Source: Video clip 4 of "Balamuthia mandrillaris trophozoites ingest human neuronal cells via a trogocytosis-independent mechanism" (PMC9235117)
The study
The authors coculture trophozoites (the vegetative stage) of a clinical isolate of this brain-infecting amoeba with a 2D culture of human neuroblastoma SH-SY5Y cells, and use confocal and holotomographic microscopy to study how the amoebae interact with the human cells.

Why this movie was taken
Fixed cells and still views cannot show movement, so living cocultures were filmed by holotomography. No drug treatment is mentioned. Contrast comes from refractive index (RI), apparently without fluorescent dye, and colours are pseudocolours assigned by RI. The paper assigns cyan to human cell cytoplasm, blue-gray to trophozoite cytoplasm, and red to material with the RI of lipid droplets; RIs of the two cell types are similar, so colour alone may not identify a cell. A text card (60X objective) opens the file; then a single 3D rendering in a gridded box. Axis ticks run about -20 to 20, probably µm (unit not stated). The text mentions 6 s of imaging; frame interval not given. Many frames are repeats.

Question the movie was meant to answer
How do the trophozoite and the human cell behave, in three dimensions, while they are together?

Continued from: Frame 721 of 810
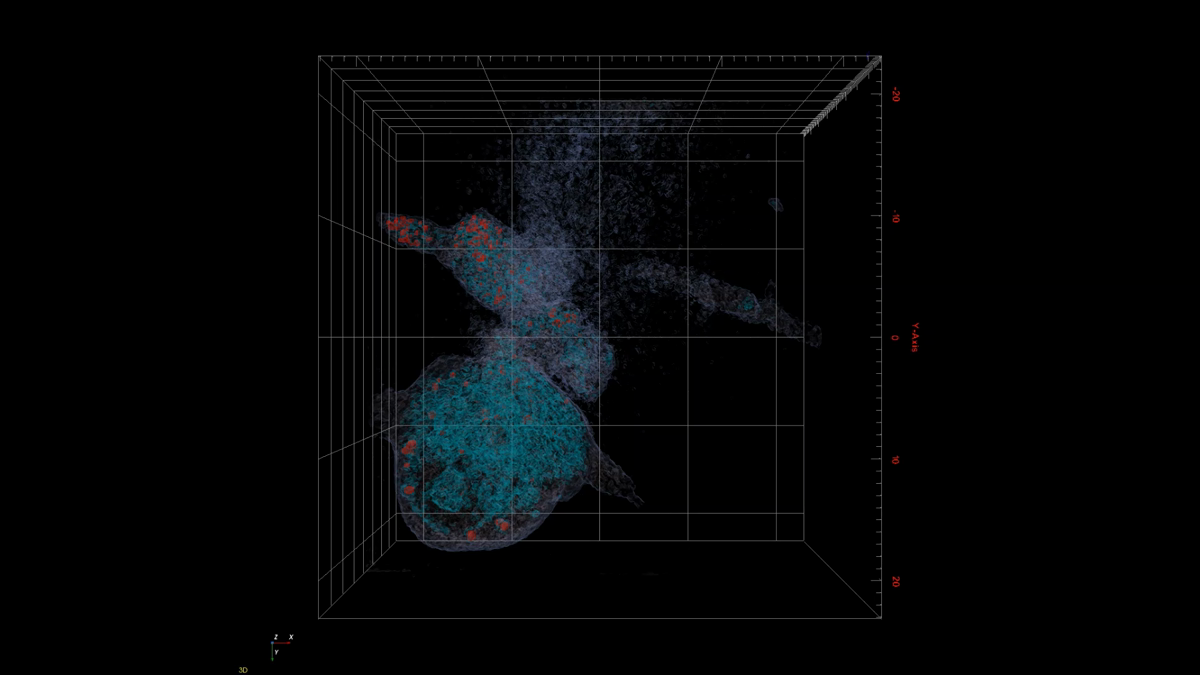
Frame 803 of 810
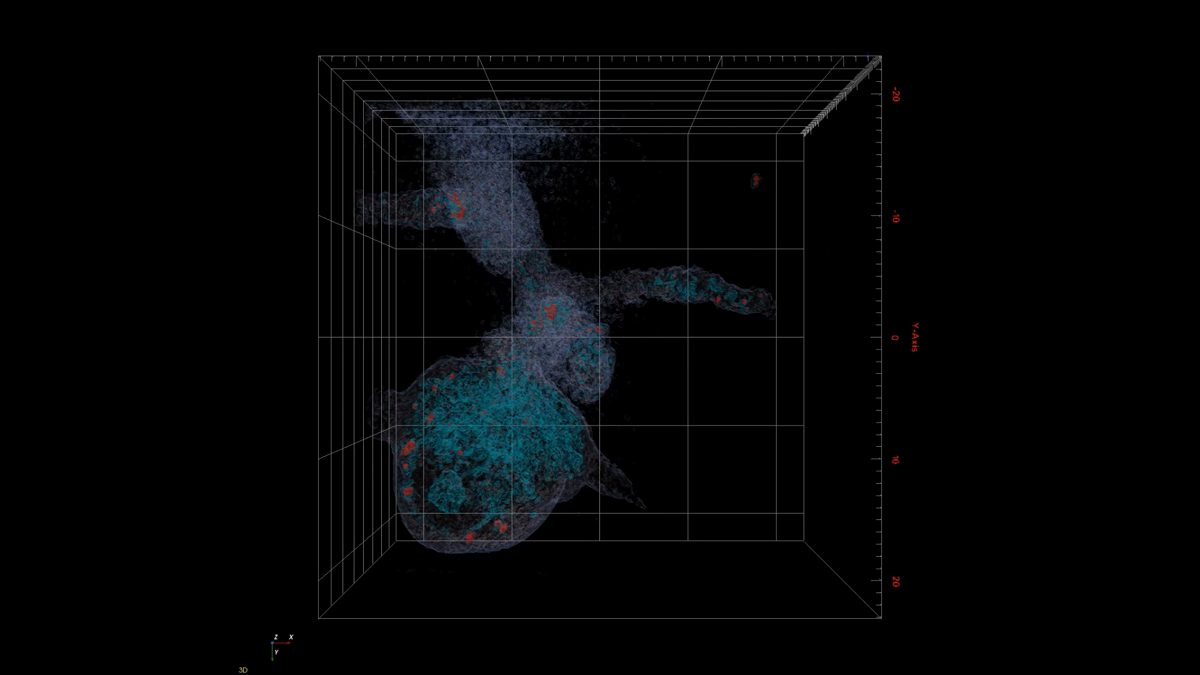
The trophozoite builds a new outer body while the lobe at the human cell's shoulder stays put. Its droplet-rich lobe loses its stub and shrinks back into the waist as the faint column becomes a defined body leaning outward beyond a narrow neck, probably through actomyosin-driven flow. Most of the droplet-range signal vanishes as this happens, before smaller amounts appear in the new side arm, the far pseudopod and the waist, so it cannot simply be followed from one branch to the next; it may have spread out, become less compact or left the imaged volume. The outer body fades into the flat edge of that volume, and its side arm, which takes up denser material and then points more sideways, also ends in a cut, so the amoeba continues beyond what is seen. The far-side pseudopod joins the waist more clearly and gains dense material and droplets, then bends back toward the human cell's side, as a flexible, searching process might.

The blunt lobe barely shifts, which fits adhesion but also a bleb of the equally still human cell. The human cell keeps its outline and process. In the last step its dense-range signal falls in the whole core, more strongly around the spherical inclusion, which then stands out as it did at the start; this argues against calling it injury. No breach, transfer or engulfment is visible.

This last volume is the same as the one in the turning view, so that view showed the end of this series and its long arm had not yet formed at frame 507.

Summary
A Balamuthia trophozoite explores by pseudopodia and, in other cultures, attaches to host tissue, invades it and damages it over hours to days. Here the probable amoeba is already against the rounded, probable SH-SY5Y cell, about 19 units across, when the view opens (frame 211), so any attachment came before filming. From frames 211 to 505 one volume turns, so no cell movement can be seen; side views (313, 467) show a bridge reaching the human cell's shoulder with no clear gap. At frame 507 the series starts from its beginning and runs through twelve evenly held volumes, the last of which is the one that was turned. The trophozoite changes from a broad, many-armed body to an elongated one, extending, bending and withdrawing pseudopodia, probably through actomyosin-driven flow. Droplet-range signal in its arms rises several-fold and then mostly disappears. A lobe at the human cell's shoulder hardly moves (about half a unit at most), and that cell keeps its outline and tapering process while its internal index fluctuates. The box cuts the amoeba off: a companion recording, apparently of the same pair, shows a trophozoite roughly 60 units long. True rates are unknown. Branch tips shift up to about 11 units between volumes, which would be some 20 units per second if the twelve spanned only 6 s. In another companion clip, played at 16 times real speed, branches swing far more slowly than that, so 6 s is probably not the span of the series.

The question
The movie answers partly. In three dimensions, the trophozoite leans on the human cell from an offset depth and remodels its free pseudopodia, while the human cell stays nearly still. The turning views (frames 271 to 467) support close contact, and the sequence from 507 to 803 shows the contrast in motion. The persistent lobe may be an amoebic foothold, but a bleb of the human cell would be just as still, and no dragging of the human surface proves mechanical coupling. I saw no breach, transfer, engulfment or clear entry of a pseudopod, although blur along depth could hide a small one. Identities rest on shape, index and behaviour, and one pair without controls cannot show killing or its mechanism.

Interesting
First, the lobe at the contact stays put while the amoeba's other branches turn over. In brain organoids trophozoites also stay attached on one side while extending branches [PMC11218984], and in neuroblastoma spheroids some of their cytoplasm pushes into the tissue as an anchor [PMC9312303]. I am confident that the lobe persists, but not that it belongs to the amoeba or that it grips. Separate membrane labels for the two cells would show its owner; gentle flow or micropipette pulling, and live actin imaging, would test adhesion.

Second, droplet-range signal in the amoeba peaks as one arm thickens and shortens (frames 669 to 721) and falls to about a twentieth by 749, with no matching gain elsewhere. Cytoplasmic streaming of the amoeba's own granules alone would keep the total, so compaction, loss from the field or depth blur must also contribute; the change is clear, its cause is not. Lipid dye in prelabelled amoebae, a different dye in the human cells, a larger field and actomyosin inhibitors would separate these.

Third, dense-range signal rises across the human cell's whole core and falls again in the last step (frames 507 to 803), most strongly around its spherical inclusion, and droplet-range specks flicker near the lobe in one volume (589). Fluctuation in the reconstructed index is the simplest reading; early stress is possible, and confidence is low. If the inclusion is a nucleolus, a nuclear dye would show it; calcium and membrane-integrity dyes, against neuroblastoma cells imaged alone, would test for stress.

